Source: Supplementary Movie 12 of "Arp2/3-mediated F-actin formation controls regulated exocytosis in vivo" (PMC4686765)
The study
The authors film secretion in salivary glands dissected from third-instar Drosophila larvae and kept in culture. The secretory cells hold large granules (3-8 µm across) filled with mucin cargo, which is normally released across the apical membrane into the gland lumen. They test what the actin cytoskeleton does in this process.

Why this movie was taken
It is one of the drug experiments. An actively secreting gland was treated with 10 µM cytochalasin D, which blocks actin polymerization, added to the medium immediately before imaging. The gland expresses Sgs3-GFP, a fluorescent secretory cargo protein, shown in white; actin and membranes are not labelled. There is a single panel, the full imaging frame; Supplementary Movie 11 is a closer view of the same recording. Live confocal imaging; the printed clock runs from 00:00:00 to 00:55:50, most likely h:min:s, so about 56 min. Scale bar 5 µm.

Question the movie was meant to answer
When actin polymerization is blocked, what happens over time to the cargo-filled granules, their size and shape, and their contents?

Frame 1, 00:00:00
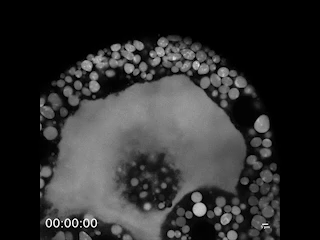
The larval salivary gland is a tube of large polarized cells around a lumen, and these cells are secreting mucin glue. Sgs3-GFP reports that cargo in two places: packed in discrete granules in the cytoplasm, and as a broad, continuous pool in the lumen, so much release happened before the clock started. The large unlabelled areas among granules are probably polytene nuclei. One cell bulges into the lumen, and the granule-studded dark island within the pool is probably another cell's apex cut by the optical plane.

In exocrine glands with large granules, a granule fuses with the apical membrane, then actin and myosin assemble on its membrane and help squeeze the viscous cargo out while the membrane is retrieved or flattened. Cytochalasin D, just added, should remove new actin polymerization, testing whether fused granules can still empty and keep their shape.

At this moment granules are mostly compact, separate and round to oval, some with uneven cargo inside. They vary in size and brightness, and one near the bulging cell's apex is especially large and bright. This is the baseline: the drug has probably barely acted, and without a membrane marker a fused granule cannot be told from a docked one.

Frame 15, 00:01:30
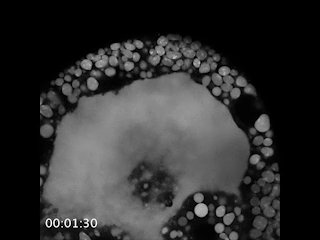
Over these 90 s the gland mainly shifts through the optical plane, and the cargo granules show no clear drug response yet. The cell apex projecting into the lumen shrinks from its edges while its granules dim and drop out at about the same time, and Sgs3-GFP from the lumen fills the space. Exocytosis should instead empty granules one by one without removing the cell around them, so this fits the plane sliding off the tip of that cell, and supports the earlier reading of the island.

The lumen outline also widens slightly, on both flanks and against the bulging cell. This could be the same shift toward a wider level, or wall relaxation or added secretion; one plane cannot separate them. Many granules in the surrounding cells can still be followed, such as the large bright one near the bulging apex, which keeps its size, roundness and signal. Others appear or vanish through the shift, so they cannot be counted as fusion or release. Cytochalasin D has probably only begun to enter the cells.

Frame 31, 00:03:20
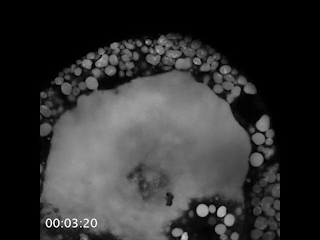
Individual granules now show what fusion looks like in this gland: sudden brightening, smoothing and swelling. Beside the lumen on the flank, one granule's Sgs3-GFP rises by about half between 01:20 and 02:00; it swells into a smooth sphere and stays full, and its neighbour follows by 02:40. In untreated glands swelling and rounding mark fusion onset (PMC10501449). Maturing glue granules become acidic enough to quench Sgs3-GFP (PMC9813115), so opening to a less acidic lumen would brighten them. These steps therefore need no drug effect.

In the upper epithelium, small dim granules give way within about 20 s, near 03:00, to a large two-lobed profile whose inner border is gone by 03:20. That speed fits granule-to-granule fusion better than plane shift. Loss of an actin coat could favour it, but this is a guess so early after drug addition.

On the rim of the bulging cell, one granule brightens at 01:40 and is gone by 03:10, as ordinary release would look. Its outermost apical granule also shrinks and fades, while the large bright one beneath is unchanged. The apex recedes and the central island keeps dissolving, so continuing plane shift contributes.

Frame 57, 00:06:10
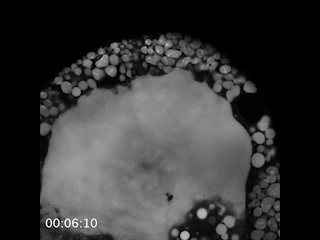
Granules that fused early now lose their cargo, while others stay full. In the bulging cell, one apical granule brightens to a peak at 03:40, dims within about 40 s to near the luminal level with its outline intact, then over two minutes turns angular, narrows to a wedge and breaks into irregular remnants. That order suits fusion with the apical membrane, pH rise, dilution of cargo, then uneven collapse; no opening to the lumen is visible.

In the upper epithelium, the merged oval also collapses step by step. From about 03:50 its lumen-facing corner becomes continuous with the pool, and by 05:30 it has narrowed to a dim wedge. This progressive shrinkage while joined to the lumen supports release from a fused compartment. Both emptied in two to three minutes, so the drug may not yet have fully blocked contraction.

Two granules further along the flank now form one elongated, lobed profile, another possible merger, and the large flank granule stays round and full, so the response is uneven. The large bright granule of the bulging cell narrows by about a quarter without dimming just as the central island disappears, as expected if the plane moves away from its equator.

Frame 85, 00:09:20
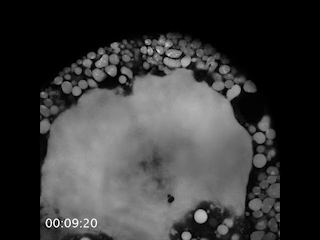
More granules near the lumen switch state, most plausibly by fusing with the apical membrane, and this time they are not squeezed empty. In the upper epithelium, a round granule turns bright, smooth and swollen at about 08:00 and its neighbour follows by 08:30, where the cargo had looked dimmer and uneven. The round one keeps its shape, while its partner dims slightly and stretches into a sausage. Opening to the lumen would probably neutralize and hydrate the cargo, raising GFP signal, before exchange lowers it again. The short delay between neighbours also fits the second fusing onto the first, though no connection is visible. In an untreated gland of the same study, granules brighten just as suddenly, but several then gain an actin ring and empty within a few minutes.

A small granule further along the apex brightens and then dims, and an elongated profile appears beside it. On the flank, the lobed profile brightens evenly after 08:50, which suggests that its two granules are now joined. Most nearby granules barely change, so plane shift explains these poorly.

The large bright granule of the bulging cell regains its former width as the central island begins to reappear, so the plane has probably moved back rather than the granule swollen. The ragged remnants beside it fade.

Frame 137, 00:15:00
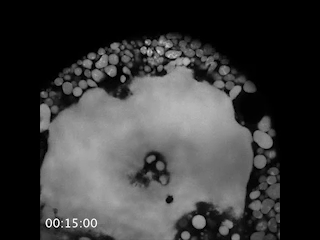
Cargo granules now join into larger compartments more convincingly than before. On the flank, the round granule beside the lumen takes in a small neighbour on its basal side by 10:50 and another on its luminal side by 11:10, giving one long, oblique profile that relaxes over about four minutes into a plump oval. At the field edge, a dim granule brightens by half within about 10 s near 12:20, outshining the one below it; a neck joins them by 12:30, and their border is nearly gone by 13:10. Membrane fusion followed by rounding under membrane tension explains this order better than a plane shift. Without an actin coat to contract them, fused granules probably stay inflated and can accept others.

In the upper epithelium, the sausage-shaped granule turns irregular from about 11:10, loses signal and becomes continuous with the pool, which supports its earlier reading as an apically fused granule. Its round partner brightens again near 12:00, then shrinks and becomes lobed.

The central island returns with sharp granules, supporting the view that the plane had slid off this cell's apex. Because the bulging cell recedes slightly meanwhile, local tissue movement probably contributes. The island's granules are therefore coming into view rather than newly forming.

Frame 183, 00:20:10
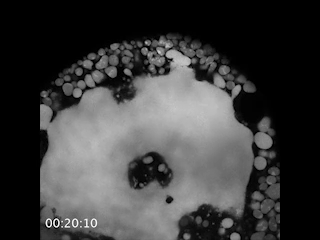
The granules near the apex keep joining into larger, lumen-bright compartments that stay inflated. The clearest case is in the upper epithelium, where a long granule with uneven cargo holds steady until 18:50. Within about 20 s its Sgs3-GFP rises by more than half, well above the bright lobes between it and the lumen; it is smooth, swollen and continuous with them, and the signals match within a minute. This fits a second granule fusing onto one already open to the lumen, so that its own cargo brightens as pH rises and mucin hydrates. Blocked actin probably leaves the first compartment uncontracted and available for fusion. An elongated profile further along the apex enlarges and brightens at 19:10 to 19:30.

The merged flank profile grows rounder, as membrane tension and cargo swelling would produce, and the field-edge compartment becomes continuous with the lumen by about 17:40.

In the bulging cell, the large granule dims and shrinks throughout the interval, turns irregular after 18:00 and leaves two small, dim profiles, by collapse or by leaving the plane, while two granules beside it give way to one plump oval. The island's cytoplasm expands steadily while one of its granules breaks into ragged remnants; tissue movement probably explains the expansion, so neither loss proves release.

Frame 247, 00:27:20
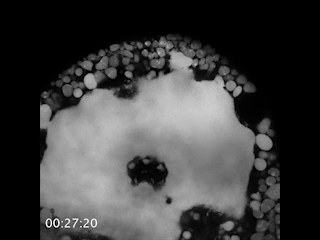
Cargo granules near the apical membrane keep fusing, and most stay inflated, but one large fused compartment now begins to deflate. In the upper epithelium, an elongated granule brightens from about 22:30, swells into a smooth oval touching the lumen, and holds its size and signal from 24:40 onward. Apical fusion with cargo hydration and a pH rise fits best. A small granule nearer the lumen nearly doubles its signal at 21:20, yet by 22:30 it has fallen well below the luminal level. Cargo exchange probably differs between granules, perhaps through pore width.

Further along the apex, one granule becomes round and bright by 23:40, while its elongated neighbour merges into the luminal pool. The earlier compound compartment loses its hooked end and broadens against the lumen, as expected if open membranes coalesce without an actin coat to retrieve them.

In the bulging cell, the plump oval brightens and enlarges by about half between 21:00 and 22:50, partly into a neighbour's position, and rounds by 24:50. From about 25:30 it shrinks, losing some 40% of its section by 27:20 and turning angular, while granules nearby persist. Slow, uneven emptying therefore remains possible without a normal actin coat. The large flank granules stay full; the island's shrinkage, with probable tissue movement, is weak evidence for release.

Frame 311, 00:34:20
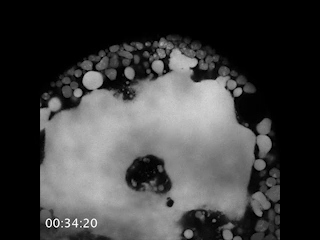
Compound fusion is now clearest in the upper epithelium: the swollen oval touching the lumen absorbs its dimmer neighbour. The neighbour more than doubles its signal and their border disappears within about 10 s, near 32:30, and the single compartment rounds into a near-sphere by 34:20. Such speed argues against simple plane shift. Membrane tension probably rounds it, with no actin coat to squeeze it empty.

Two nearby granules brighten and smooth in turn, by 28:30 and 30:50. The second then draws out a tapered neck toward the lumen, the most direct sign yet that these bright granules are open apically, and it stays inflated. The compound compartment beside it gains a side arm where a separate granule had sat. At the field edge, a round bright granule appears near 34:20 where only faint profiles had been.

On the flank, a long-stable full granule becomes pear-shaped after 33:40, extending into a small neighbour's position. Lower down, a large dim granule brightens at 28:20 and joins a small one as a dumbbell; by 29:00 a second pair has joined alongside it.

In the bulging cell, the deflating compartment collapses to a ragged strip by 31:40, the exception to the general stalling. Most basal granules barely change. The island enlarges again, probably through tissue movement.

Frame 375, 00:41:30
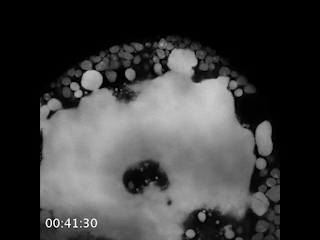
Cargo granules near the apex keep fusing with each other, and the merged compartments stay large. On the flank, the pear-shaped granule's dim neighbour brightens first, from 34:20, and by 35:40 outshines it; the border is gone by 36:20, leaving one evenly labelled capsule. That overshoot means the neighbour's own GFP brightened, probably as pH rose through a first narrow connection, rather than filling with its partner's cargo. A slight waist persists to 41:30. Lower down, the two dumbbells plump up until only a thin dark line, probably their pressed-together membranes, divides them, and a bright bridge to the lumen forms.

In the upper epithelium, the merged sphere is not squeezed empty; its section grows by about 15%. The lumen-connected compound compartment takes in a dim granule on its basal side: it brightens within 20 s at 38:40, and the cleft between them is gone by 40:00. The side arm is absorbed and the whole rounds, as expected from membrane tension without an actin coat. The necked granule instead shrinks and dims, so slow cargo loss may still occur, though plane shift could contribute. A small granule beside the sphere brightens at 41:20, suggesting new fusion.

The island's ragged granules give way to a luminal bay, but its blurring edge and a fading dark fragment nearby suggest plane shift.

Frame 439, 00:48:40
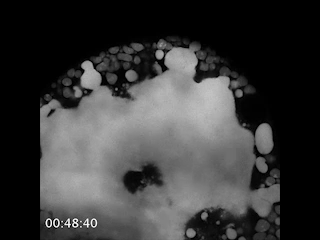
Compound fusion keeps spreading basally: granules that sat behind an already fused compartment are drawn in. The sphere in the upper epithelium keeps its size until 48:00, while its contact with the lumen widens into an open neck. By 48:20 the separate, dimmer granule on its basal side has doubled its signal and joined it through a broad neck, briefly outshining it before the two match. The neck is probably an early stage before rounding. Without an actin coat, the sphere's uncontracted membrane apparently remains a fusion target. The compound compartment likewise gains a bright bump by 48:40, and a separate granule near it turns bright and smooth at about 45:00.

On the lower flank, a large dim neighbour brightens at 42:30 and within half a minute is continuous with the compartment already bridged to the lumen; the dividing line there is faint by 48:40. The capsule above gradually loses its waist, which is gone by about 48:00, so rounding took over ten minutes, far slower than equalization of the signals. Smaller pairs beside the sphere and below the capsule also become bilobed. At the field edge, the round granule opens broadly into the pool, leaving a sliver of cytoplasm between.

Most basal granules remain separate. The island fades further, probably still through plane shift.

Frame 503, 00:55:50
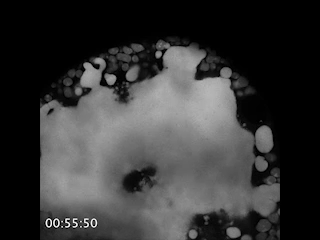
The fused compartments keep drawing in granules from behind them, and membrane fusion and equalization of GFP signal clearly outrun rounding. On the upper-epithelium sphere, a second arm appears by 52:10; by 54:30 it has joined a bright basal profile as a hook, most likely sequential fusion onto a fusion-competent membrane. The first lobe has narrowed to a knob rather than merging into the sphere, so the rounding I predicted has not happened. The lumen-open compound compartment also gains a side lobe by 52:10, where separate granules had sat, and a granule between it and the sphere stretches basally after 53:20.

New granules still fuse: one on the flank turns round and bright at about 53:40, and the dim, angular one beside the sphere, unchanged at 54:30, is bright and smooth by 55:50. Secretion therefore probably still begins, with fusion and pore opening, without new actin. What appears to fail is mainly contraction and membrane retrieval: large compartments remain full of cargo. The flank capsule does shorten, losing about a tenth of its section without dimming relative to the lumen, by late rounding or very slow loss. Many basal granules remain separate. Without an untreated gland here, the drug's role remains an inference.

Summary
Salivary gland cells secrete mucin glue by fusing cargo granules with the apical membrane. Normally, actomyosin then helps squeeze each granule empty. At 00:00:00 the granules were mostly compact and separate, and the lumen already held released Sgs3-GFP. Tissue movement through the optical plane hid much of the first six minutes, but from about 01:40 single granules brightened suddenly, smoothed and swelled, as expected when they open to the lumen. Two that fused early, including a merged pair, collapsed within two to three minutes, by 06:10. From about 08:00 most newly fused granules stayed inflated. Compound fusion became convincing from 10:50 and produced a large lumen-continuous compartment in the upper epithelium by 20:10, which took in another basal granule at 38:40. Another pair became a sphere by 34:20, and a flank pair became a capsule by 36:20. The sphere gained a lobe at 48:20 and a hook by 54:30. One large compartment deflated raggedly between 25:30 and 31:40. Many basal granules remained separate. Fusion therefore continued under cytochalasin D, while contraction and membrane retrieval apparently failed for most compartments.

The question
The movie answers this partly. With actin polymerization blocked, many apical granules enlarge, fuse with one another and become irregular compartments instead of shrinking away. Their signals become even and bright, and many stay cargo-filled for many minutes. Compare the separate granules at 00:00:00 with the lumen-continuous compartment at 20:10, the sphere at 34:20, and the hooked sphere and flank capsule at 55:50. In an untreated gland of the same study, several granules that brightened the same way emptied within about two to five minutes, and compound exocytosis is rare in normal glands (PMC10501449). The response is uneven: most basal granules change little, and a few apical ones collapsed raggedly, as at 06:10 and 31:40. Without actin and membrane markers here, this movie alone cannot prove that actin loss causes this or time each pore opening.

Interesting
First, brightening takes only 10 to 20 s in many granules, and an incoming granule often outshines the compartment it joins before the two match, as at 19:10, 35:40 and 48:20. Cargo flowing in from the partner cannot explain that overshoot; loss of acid quenching of Sgs3-GFP (PMC9813115), with mucin hydration, fits better. I am moderately sure; a pH-insensitive cargo tag and an extracellular dye would separate pH, mixing and lumen access.

Second, most visible mergers involve compartments that are already bright, while dim basal granules rarely join each other. Fused membrane may acquire apical fusion machinery, and actin may normally limit this by retrieving it or acting as a barrier. I am moderately sure of the pattern and unsure of the cause; imaging SNAREs and PIP2, and comparing myosin inhibition with cytochalasin, would test it.

Third, signals match within about two minutes, yet the flank capsule's waist lasted over ten minutes and the sphere's arms persist. Viscous mucin, neighbouring cell contents or residual cortex could resist rounding. I am sure of the delay, not its cause; membrane-tension measurements and cargo FRAP could distinguish these.

